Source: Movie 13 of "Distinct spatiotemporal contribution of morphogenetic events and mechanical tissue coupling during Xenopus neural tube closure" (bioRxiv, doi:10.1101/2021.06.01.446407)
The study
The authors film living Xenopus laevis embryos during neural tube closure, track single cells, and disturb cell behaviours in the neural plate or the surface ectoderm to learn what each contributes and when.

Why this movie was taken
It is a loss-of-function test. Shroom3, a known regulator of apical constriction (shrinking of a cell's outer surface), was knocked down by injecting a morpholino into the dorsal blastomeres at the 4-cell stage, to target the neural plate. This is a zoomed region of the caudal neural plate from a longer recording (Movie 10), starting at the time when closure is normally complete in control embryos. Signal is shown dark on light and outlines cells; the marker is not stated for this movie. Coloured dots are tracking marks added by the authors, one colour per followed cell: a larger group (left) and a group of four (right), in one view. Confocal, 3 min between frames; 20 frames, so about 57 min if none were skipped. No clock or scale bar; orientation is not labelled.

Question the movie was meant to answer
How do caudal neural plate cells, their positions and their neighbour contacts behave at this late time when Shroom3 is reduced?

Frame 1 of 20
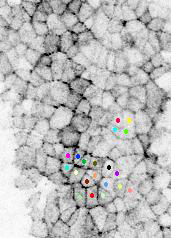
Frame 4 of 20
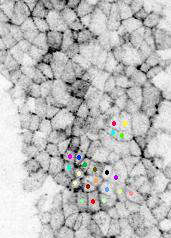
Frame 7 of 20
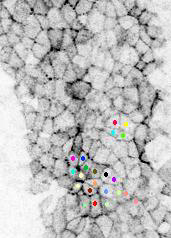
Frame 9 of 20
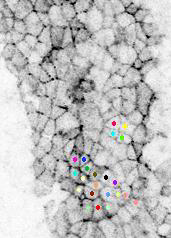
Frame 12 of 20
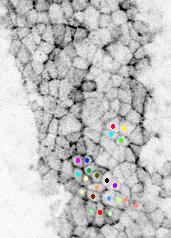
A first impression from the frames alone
Three stacked cell pairs close together in parallel while cells above and below them separate. Seen: three facing pairs of followed cells each lose roughly two-fifths to one-half of their spacing. For the lowest pair, the cells above and below start about as far apart as the pair itself and end well over twice as far apart. The notes describe single neighbours approaching, not a repeated pattern along one line. Inference: two columns may be interdigitating in a zipper-like series of exchanges with Shroom3 reduced. Uniform narrowing of all cells could give similar spacings, so neighbour changes are not proven.

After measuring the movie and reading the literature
Stacked cell pairs converge with the neural plate
In one frog embryo with reduced Shroom3, three of three stacked cell pairs come together and gain or enlarge shared edges, mostly as far as the overall narrowing of the tissue predicts, and the source authors already show these same cells exchanging neighbours.

Two needed tests are missing: no stage-matched control of this late window was measured, and cell edges were not segmented in control movies. I therefore make no claim that the pattern depends on Shroom3.

As the posterior neural plate narrows and lengthens, its cells exchange neighbours. The source authors film this continuing in a Shroom3 morphant after controls have closed. The first reader saw three stacked pairs closing and suggested a zipper.

The closure is seen in 3 of 3 pairs as I matched them by dot colour. Spacing falls to 0.49-0.57, and the orange and red cells around the lowest pair part from 20.1 to 30.2 px. Watershed outlines show shared edges growing from 0-2 px to 11, 5 and 13 px in 3 of 3 pairs while other contacts go. Elongation with fixed neighbours does not fit. Two limits: the orange-red edge was tiny at the start, and dot-centre Delaunay scores only two of three as gains.

Most of the closure follows the tissue. A strain fitted on the 8 cells outside the stack, 0.56 across by 1.33 along, predicts 0.59-0.69 for the pairs. Flow in three regions without tracked cells narrows by 0.55-0.60. Some measurements go the other way. Every pair closes more than predicted; cream-orange exceeds the spread among pairs; the stack's mean extra closure of 0.09 is matched by 14 of 149 triplets. Other neighbours hardly close or part, so the strain is uneven. Fellow closures off the row are slightly weaker, and one further strong pair lies on the row's extension.

Order does not support a zipper, nor fully exclude one. Contacts start with the lowest pair, yet half-closure is last there.

In Movie 3, coordinates read by eye, 5 of 15 control caudal pairs close to 0.6 or less, against 5 of 13 here and 0 of 14 rostrally. Movie 12 gives 0 of 7 during convergent extension and 7 of 11 during constriction, so spacing alone is neither universal in extension nor specific to it.

Supplementary Figure 2D already shows these cells, with red and orange as the authors' example of exchange. The published paper repeats the claim. Normal Xenopus plates show similar exchanges, and shroom3 crispants keep normal exchange numbers.

Conclusion: seen, real neighbour changes in one patch; inferred, ordinary prolonged convergent extension; untested, the mechanism. New here are only the measurements. Interest is low.

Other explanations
1. Ordered zipper or locally coupled exchanges (about 7%). For: 3 of 3 pairs gain edge in one oblique row; lime-pale green (0.56), on that row's extension, also closes; small extra closure (9% test). Against: no agreed order: sustained contact begins lowest (7-9), top (10), middle (11-14), whereas half-closure is middle 5, top 6, lowest 10. With 2-3 frame error the order is unresolved rather than excluded. Off-row pairs close too, somewhat less (black-orange 0.62, purple-orange 0.67, olive-black 0.68).
2. Cell narrowing with unchanged neighbours (about 2%). Against: edges of 0-2 px become 5-13 px in 3 of 3 pairs.
3. Foreshortening as the plate folds, or residual constriction: minor contributor. For: area 0.73. Against: it cannot alone stretch the other axis 1.3-fold or create edges.
4. Division of the cream cell: can contribute to cream-olive only, 1 of 3 pairs.
5. Dot error: masked-dot flow gives 0.63 by 1.31 against 0.61 by 1.29 from dots. Flow end points mostly miss by under 3.5 px, but two of the group-of-four cells by 4.3 and 5.7 px.

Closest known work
Nearest: PMC9340557 (opened), the published version: same claim of prolonged intercalation in Shroom3 morphants. Left as new: only pair spacings, edge times and strain comparison for one patch.
PMC6115189 (opened): normal Xenopus neural plate; mediolateral junctions shrink, T1s, and rosettes from two neighbouring junctions shrinking together. Same process, without Shroom3 loss.
PMC9010020 (opened): shroom3 crispant Xenopus, no effect on T1 number; not this late window.
PMC4365487 (opened): mouse, Shroom3 loss disrupts planar arrangement; it tests rosettes in fixed tissue.

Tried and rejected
Not supported: a wave along the row; two timing measures disagree. Not significant: extra closure of the stack, 14 of 149 triplets. Delaunay edges as a stand-in for contacts: misses brown-light blue and gives 4 switches even in the rostral control that has no strong closures, so it is a weak test. Movie 12 as control: sparse, different scale, and constriction also draws pairs together. Same cells in Movie 10: not pursued.

